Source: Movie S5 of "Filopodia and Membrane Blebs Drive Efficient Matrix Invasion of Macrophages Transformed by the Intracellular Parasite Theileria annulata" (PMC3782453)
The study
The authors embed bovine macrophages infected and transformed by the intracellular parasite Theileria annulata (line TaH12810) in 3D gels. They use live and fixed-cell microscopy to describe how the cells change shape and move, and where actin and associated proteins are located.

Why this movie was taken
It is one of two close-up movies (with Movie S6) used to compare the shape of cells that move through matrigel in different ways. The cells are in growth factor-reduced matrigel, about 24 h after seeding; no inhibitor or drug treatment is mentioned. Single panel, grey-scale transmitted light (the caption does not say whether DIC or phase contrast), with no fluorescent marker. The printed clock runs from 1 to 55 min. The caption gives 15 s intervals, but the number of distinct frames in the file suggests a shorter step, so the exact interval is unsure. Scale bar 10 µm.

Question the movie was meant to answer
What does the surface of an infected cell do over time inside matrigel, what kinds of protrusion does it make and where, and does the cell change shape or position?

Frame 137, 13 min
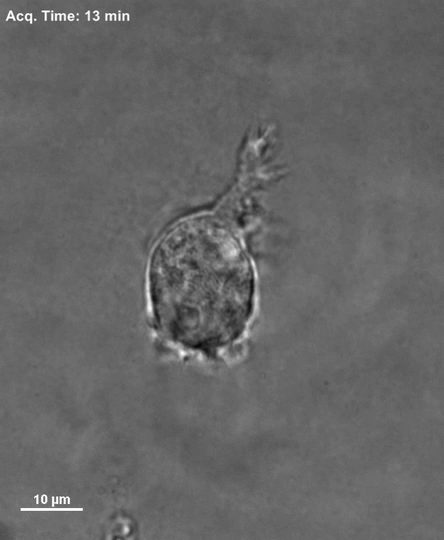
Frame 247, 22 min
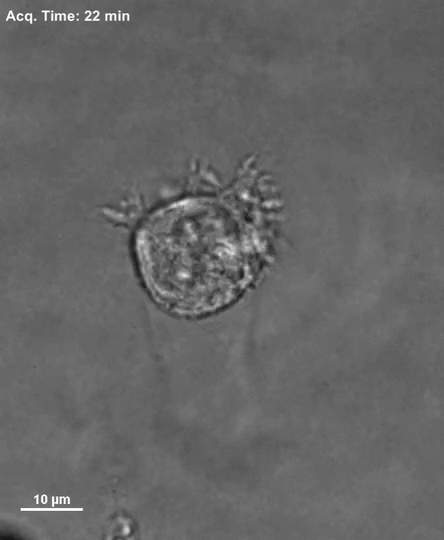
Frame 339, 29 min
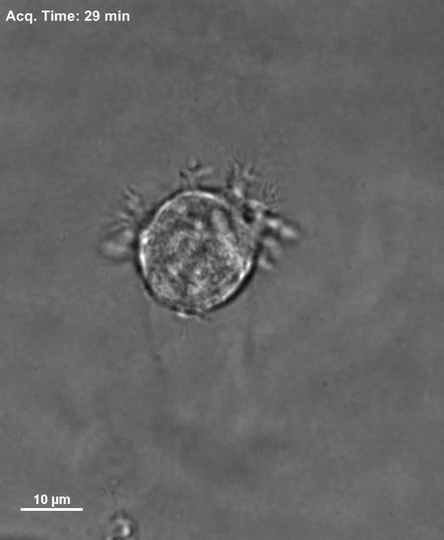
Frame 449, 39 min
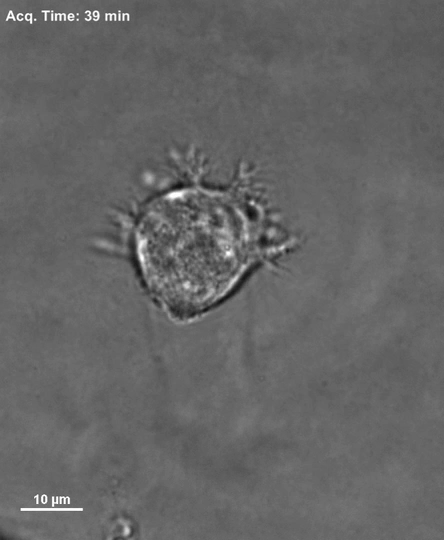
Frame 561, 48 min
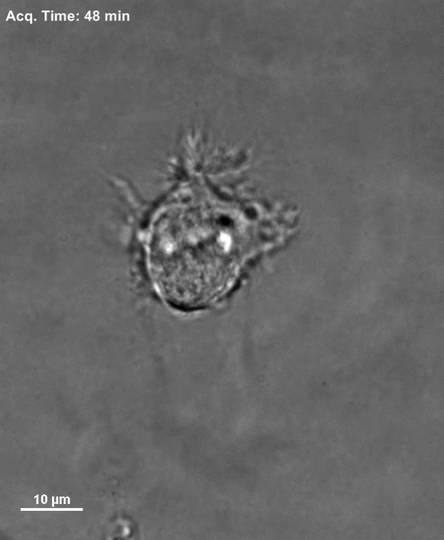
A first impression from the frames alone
A dense spot at the tuft base stays fixed in the gel while the cell body moves past it. Seen in frames: a compact dark spot sits at the same place in the gel, within about 1 µm by eye, in many frames at 11-15, 17-18, 27-29, 37-39 and 48 min. Over that time the rear swung backward and then 6-7 µm forward, and the stalk collapsed. The spot lies on the stalk at 13-15 min, at the body edge at 17-29 min, and among the flank processes later. The notes follow the tuft but not this point. Inference: it could be a long-lived adhesion or plug of gripped matrix past which the cortex flows, so the cell pivots on one anchor for over half an hour. A dense gel granule that the tuft grips is an equally good explanation. The spot shows only at some focal planes, and I cannot show that it is part of the cell.

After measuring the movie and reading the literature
A dark mark stays put as cell moves
In one filmed cell, a dark mark at the root of a bundle of projections stays near the same place in the gel while the cell body shifts about 5-7 µm in the first 22 minutes, but afterwards the body moves too little to tell, other places on the cell are just as steady, and the mark changes shape, so it does not show a special anchor.

A Theileria-infected macrophage lies in a tunnel in matrigel and pushes bundles of fine processes into the gel. The first reader saw a dark spot at the root of one bundle that seemed fixed in the gel while the cell moved. This is one cell, and the best test, looking at the same gel without the cell, cannot be made because the cell never leaves.

Part of the observation holds. After removing drift and allowing for a focus swing every 1.85 min, a dark feature lies within 1 µm of one gel point in 166 of 216 images and in all 29 focus cycles. It is there from the start, not only from frame 112. A stricter rule finds it in 118 of 216 images, and weakly near the end. In frames 1-250 the body moves 5-7 µm, and there the feature follows the gel better than the body: 0.95 against 0.70, then 0.96 against 0.57.

Part of it does not hold. After frame 250 the body moves only 1-2.6 µm, so fixed in the gel and fixed in the cell look nearly alike. The spot is not the only steady place: in frames 112-250 the right body edge scores 0.93 and an interior site 0.80, against 0.83 for the fixed point, and later several sites are steadier. Within single focus classes it does beat other border sites, but a pooled, wider comparison is a tie. Nor is it one compact grain. It is a bar, a split pair, a round blob, then a corner of the cell edge, and its contrast varies several times more than that of a debris particle.

The likeliest reading, at about 50%, is a process root leaving the cavity through an opening that hardly moves in the stiff gel. That is inference. Adhesion, force and pivoting are untested. A gripped granule, gel compacted at a corner, or simply a still flank remain possible. Cell-free gel measured here contains nothing so dark, though one debris particle at the field's edge does.

Among other movies, none of the three opened gives a measured equivalent. The source shows the spot, unlabelled, in an enlarged still of Fig. S1; Figs 1, 2 and 5 show tunnels, pores and actin-rich necks but not this mark. The nearest result is WASP puncta that stay fixed to the substrate under moving neutrophils. What is left as new is a description from one cell. Lifeact with paxillin and labelled laminin, at constant focus until the cell leaves, would decide it.

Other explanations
1. Single long-lived adhesion on which the cell pivots (8%). For: gel-fixed while the body moves in frames 1-250. Against: shape changes and splitting, other equally steady sites, no marker. Pivoting and force were not tested.
2. Pre-existing granule or debris gripped by the tuft (17%). For: the field holds one debris particle of similar contrast (LoG 19-26); the mark is there from frame 1. Against: contrast and shape vary far more than that particle, and none occurs in about 2,500 µm² of cell-free gel measured. Overlying cell structure could cause the variation, so it is not excluded.
3. Gel compacted or scarred by the cell at a cavity corner (10%). For: S6 cell leaves fixed marks; the spot lies roughly above the right tunnel wall dashed in Fig. S1. Against: S6 marks are fainter (LoG 9-12), though in another movie and focus.
4. A still flank or several unrelated dark features taken for one spot, helped by the focus swing (15%). For: other steady sites on the edge and inside, several dark peaks per image and a 2 µm jump with focus, little body movement after frame 250. Against: it beats border controls within each focus class, and the low-focus kymograph is a nearly continuous line that fades near frames 530-600.

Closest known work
Nearest opened: PMC8719638 (passages read). WASP puncta in neutrophils often stay at the same place relative to the substrate on the minute scale despite bulk cell displacement, depend on integrin adhesion, and mark inward membrane deformation. Same: a substrate-fixed point under a moving cell. Differs: a named molecule, many cells, coverslips, minutes, uninfected cells; here an unlabelled mark, one cell, matrigel.
PMC3782453 (source, opened): body passes through fixed pores with an actin/ERM neck. Same: fixed opening, moving body. Differs: saltatory passage of the whole body, not the root of a flank tuft in a tunneling cell.
PMC3953445 (opened, passages): podosomes in 2D and invasive protrusions in matrigel in infected cells; no fixed root in the passages read.
PMC6158345 (opened, passages): review of 3D actin protrusion; background.
PMC7480866 (abstract only): model of a protrusion adhering to a matrix node and pulling the body.
Left as new: only the description of a gel-fixed process root in this one tunneling cell. Six searches showed no report of it in titles and abstract openings.

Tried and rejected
The 10 px search gave 95% detection, but control sites did as well (up to 0.95), so it is not used as evidence; its position SD (3.3/4.2 px) is limited by the window. A first tracking run printed nothing and was rerun with a faster mask. My earlier statement that later-fixed flank roots support fixed gel openings is withdrawn: after frame 250 the body moves only 1-2.6 µm, and interior sites are as steady. Texture comparison in S6 failed because one control region was contaminated. Automatic neck tracking in S14 failed and the first persistence map picked the scale bar; the cropped S14 scores reflect DIC shading, so the S14 neck is by eye only. The empty-gel test cannot be run.

